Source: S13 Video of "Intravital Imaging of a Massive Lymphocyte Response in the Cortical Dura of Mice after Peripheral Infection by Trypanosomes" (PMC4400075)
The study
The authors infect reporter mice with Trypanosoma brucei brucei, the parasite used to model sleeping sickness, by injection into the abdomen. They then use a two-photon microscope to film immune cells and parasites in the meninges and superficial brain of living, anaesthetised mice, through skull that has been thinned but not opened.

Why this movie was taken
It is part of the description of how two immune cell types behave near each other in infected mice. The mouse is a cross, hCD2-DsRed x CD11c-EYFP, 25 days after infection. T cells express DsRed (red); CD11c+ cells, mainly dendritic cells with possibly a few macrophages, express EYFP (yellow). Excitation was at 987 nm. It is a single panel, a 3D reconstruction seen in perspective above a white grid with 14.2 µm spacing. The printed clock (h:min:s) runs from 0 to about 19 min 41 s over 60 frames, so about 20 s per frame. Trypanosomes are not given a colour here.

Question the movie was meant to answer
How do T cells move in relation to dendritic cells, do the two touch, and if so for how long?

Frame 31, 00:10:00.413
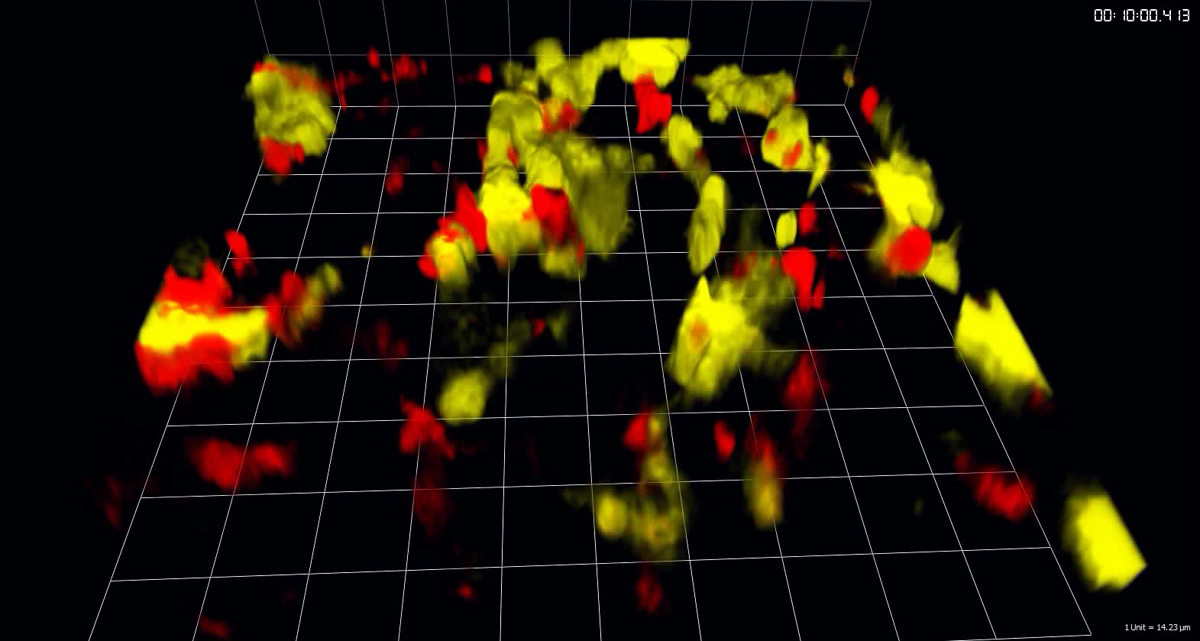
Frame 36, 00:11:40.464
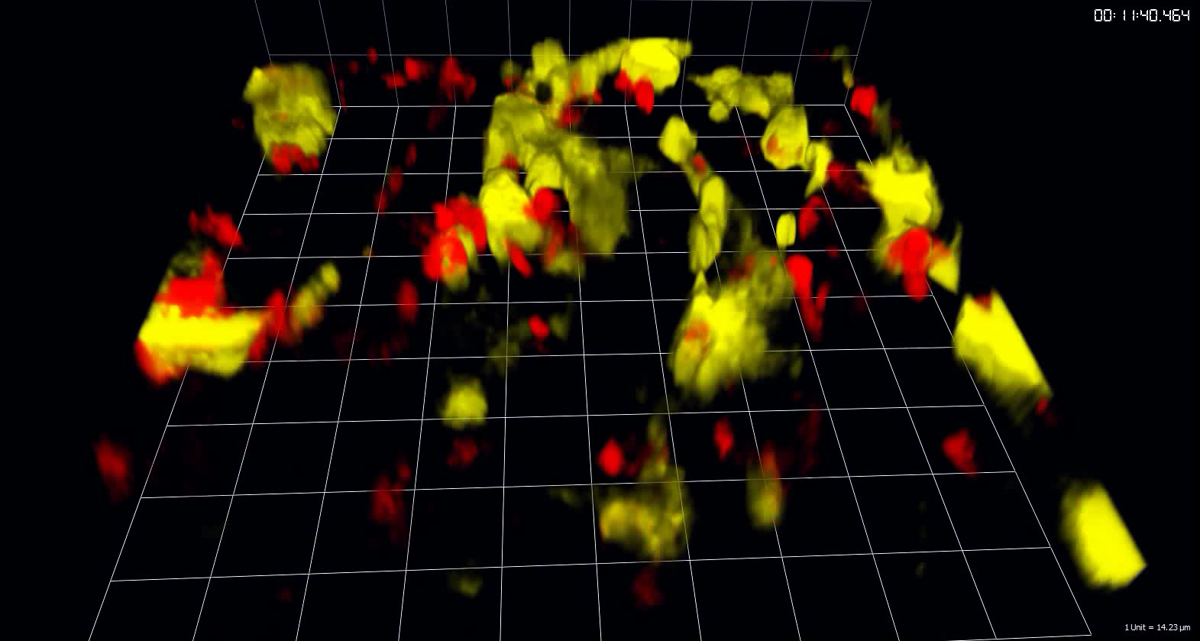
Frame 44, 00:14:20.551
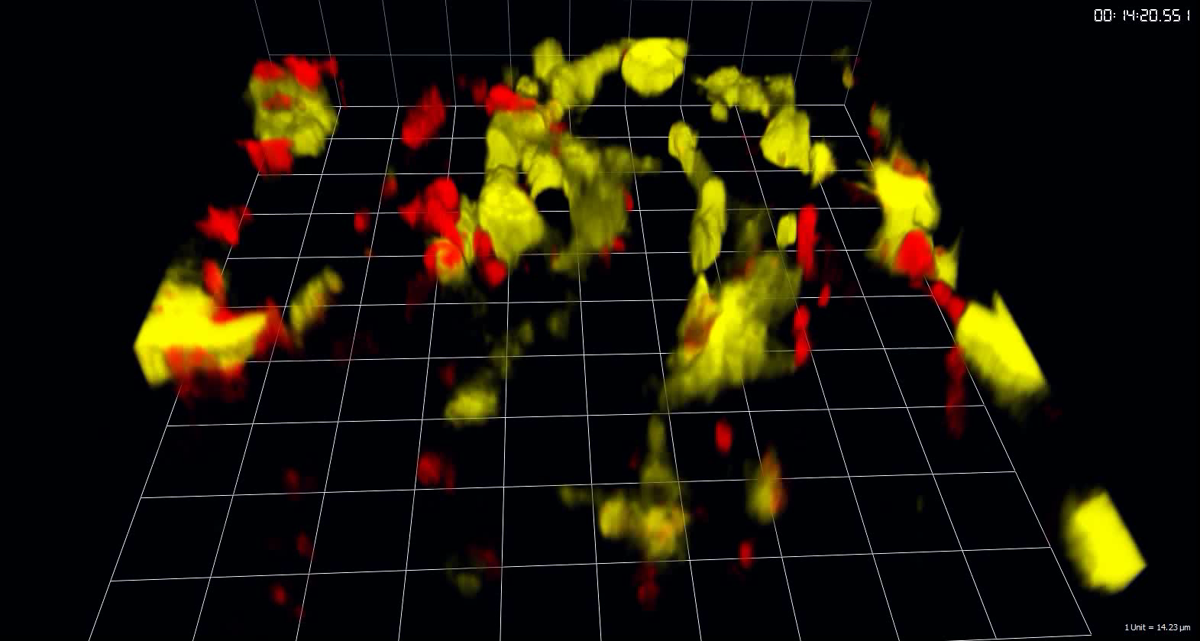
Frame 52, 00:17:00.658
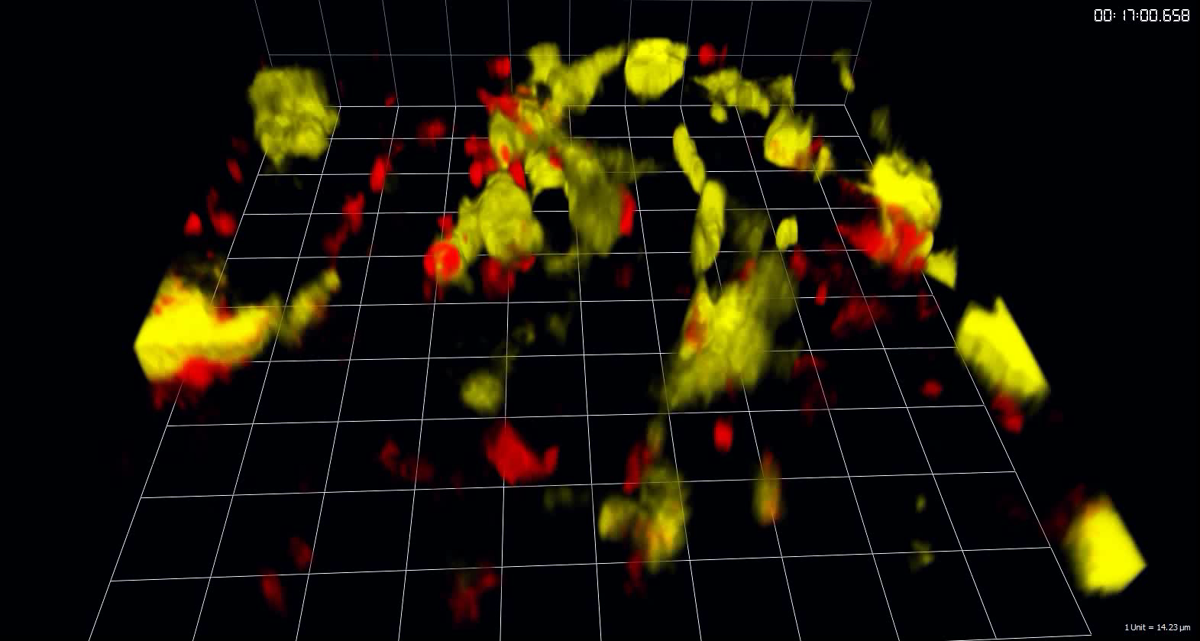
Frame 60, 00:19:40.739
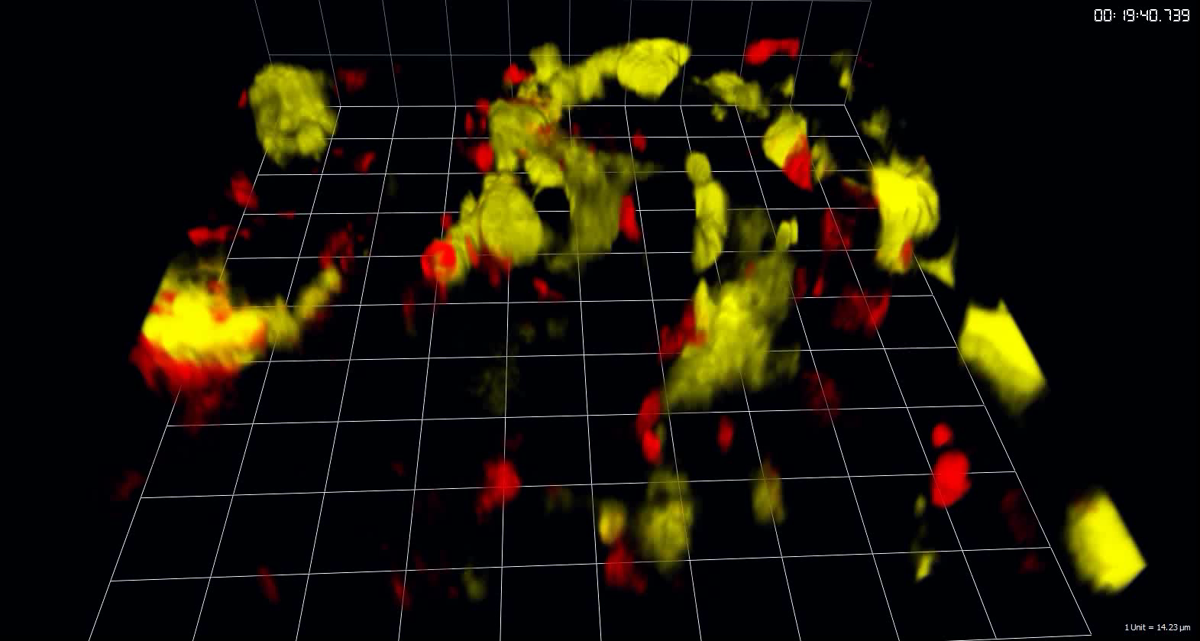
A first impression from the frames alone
The central CD11c+ cell elongates toward a neighbouring CD11c+ cell until the two appear joined. Seen: early on, the central cell is a compact, roughly triangular body with a dark gap between it and the front cell's process. From about 12:40 its lower end draws out. By about 14:00-15:00 it is a diagonal spindle whose tip meets the front process, and the join persists in most later frames. The notes treat this cell as fixed and missed it. Inference: this could be dendrite extension along a shared fibre or vessel, or direct contact between antigen-presenting cells that could allow exchange of membrane or antigen. It starts after T cells largely leave this cell's flank, so release from T cells or a new local cue may precede it. Overlap in projection is the main alternative.

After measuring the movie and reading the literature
Dendritic cell edge re-extends toward neighbour, contact unproven
In the inflamed covering of one mouse's brain, one immune sentinel cell pulled back its lower edge and pushed it out again by a few micrometres, so that it usually looked joined by a faint bridge to a neighbour, but the single slanted view cannot show that the two really touched.

What cannot be tested comes first: this is a single rendered viewpoint, so it cannot show whether the two cells touch. The count is one pair, in one movie, from one mouse.

Dendritic cells constantly push out and pull in their edges. An edge that reaches a neighbour is therefore expected, unless contact is shown to be real, directed or unusually stable. The first reader saw the large central CD11c+ cell draw out from about 12:40 and join the upright process of the front cell.

The late movement is there. Yellow at the cell's lower-left corner rises from 19 to 59 within 40 s, 5-6 times frame noise. A faint bridge of at least 20/255 is present in 17 of 22 frames from frame 39, against 4 of the 38 before; a pair with a clear gap never connects.

The story needs correction. The corner was out during the first six minutes, went in during frames 19-38, and came out again. At threshold 60 the gap is 27, 37.5 and 26 px, so no narrower at the end than at the start. The advance is about 3 micrometres if the cell lies on the grid plane. The bridge drops below 20 in frames 41, 49, 55, 57 and 60, and its longest unbroken run is 7 frames. A separate dim speck lies beside the tip as the join begins. The printed still of time zero shows the pair almost touching.

Nor is the event alone. Of 111 neighbouring pairs in this movie, 10, at about five sites, changed between mostly joined and mostly apart, some joining and some parting. In the uninfected control both cells changed length by tens of micrometres, though they stayed too far apart to join. The paper calls constant extension and retraction the identifying feature of these cells. The best reading is an ordinary withdrawal and re-extension. Other regions also changed somewhat over the same step, in no common direction, which leaves a small chance of an optical cause.

Touch and overlap are about equally likely. A cue from departing T cells rests on one event, and the edge was also out beside T cells. Transfer of membrane or antigen is untested. The process was better linked to the central cell than to its own body in only 3 of 22 late frames, which speaks against a lasting handover.

The passages read do not describe this pair, but they do describe the behaviour, as do two related papers. What is left as new is one instance, with contact unproven.

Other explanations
Question A, why the picture changes (sums with the best explanation to 100%).
A1. Focus, drift or rendering: about 12%. FOR: mean z drift of 4.9 um/h is about 1.6 um here; smoothing, contrast enhancement and channel subtraction were sometimes used; several other regions also changed modestly. AGAINST: local step within 40 s, no common direction.
A2. A separate CD11c+ fragment, unmasking by departing T cells, or a cue from them: about 8% together as main cause. FOR: dim speck at frames 36-40; red around the cell falls from about 3,800 px (frames 13-18) to 200 (31-38). AGAINST: the corner was smallest after the red had gone, and was out while T cells were there. The lagged correlation (-0.84 at 12 frames) is between two slow trends in one event and is not evidence of cause.

Question B, do the cells touch in late frames (separate 100%).
B1. Overlap or near approach without contact: about 50%. FOR: one viewpoint, dim broken bridge (17/22 frames, longest run 7), separate speck. AGAINST: no direct evidence for different depths.
B2. True contact: about 50%. FOR: 17/22 frames joined. AGAINST: 5/22 below threshold; z resolution cannot separate a few um.

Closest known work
Nearest: PMC4400075 (source, opened at passages): same cells and movie; dendritic cells constantly extend and retract processes. Left as new: only this one pair whose re-extended edge looks joined to a neighbour, contact unproven.
PMC5595162 (opened at passages): same group; rapid extensions and retractions of dendrites of a dendritic cell. Differs: no joining pair in the passages. It cites Lindquist 2004, 'Visualizing dendritic cell networks in vivo', which I could not open; contacts within such networks are recalled, not tested.
PMC3567047 (opened at passages): GFP+ dendritic-type cells at the brain surface, fast remodelling with extensions and retractions, mostly seen in cortical tissue. Differs: reporter; mainly cortex rather than dura.
PMC3458805 (opened at passages): airway CD11c-EYFP cell motility; no such contact in the passages.
PMC10723712 (opened at passages): immune populations and lymphoid aggregates in T. brucei-infected meninges; not this live event.
PMC4283639 (abstract only): membrane/MHC transfer between cells; nothing here tests it.

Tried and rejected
Joining on raw frames was broken by the grid lines; replaced by in-filled connectivity. Component counts over the field showed no trend. A first scan of all neighbouring pairs (58 pairs, 4 switching) did not pick out the target pair, so it does not count; a revised scan did (111 pairs, 10 switching). Pairs share cells and some objects are parts of one cell, so 111 is not a count of independent cells. Depth from the printed stills: not attempted numerically, pixels unavailable. T cell departure as trigger: not testable from one event. Process handover: 3 of 22 frames only. Global step and duplicated frames: not found. Seven literature searches (18-21, 26, 27, 31) found no paper on this event; titles and abstracts only, so weak evidence of absence.

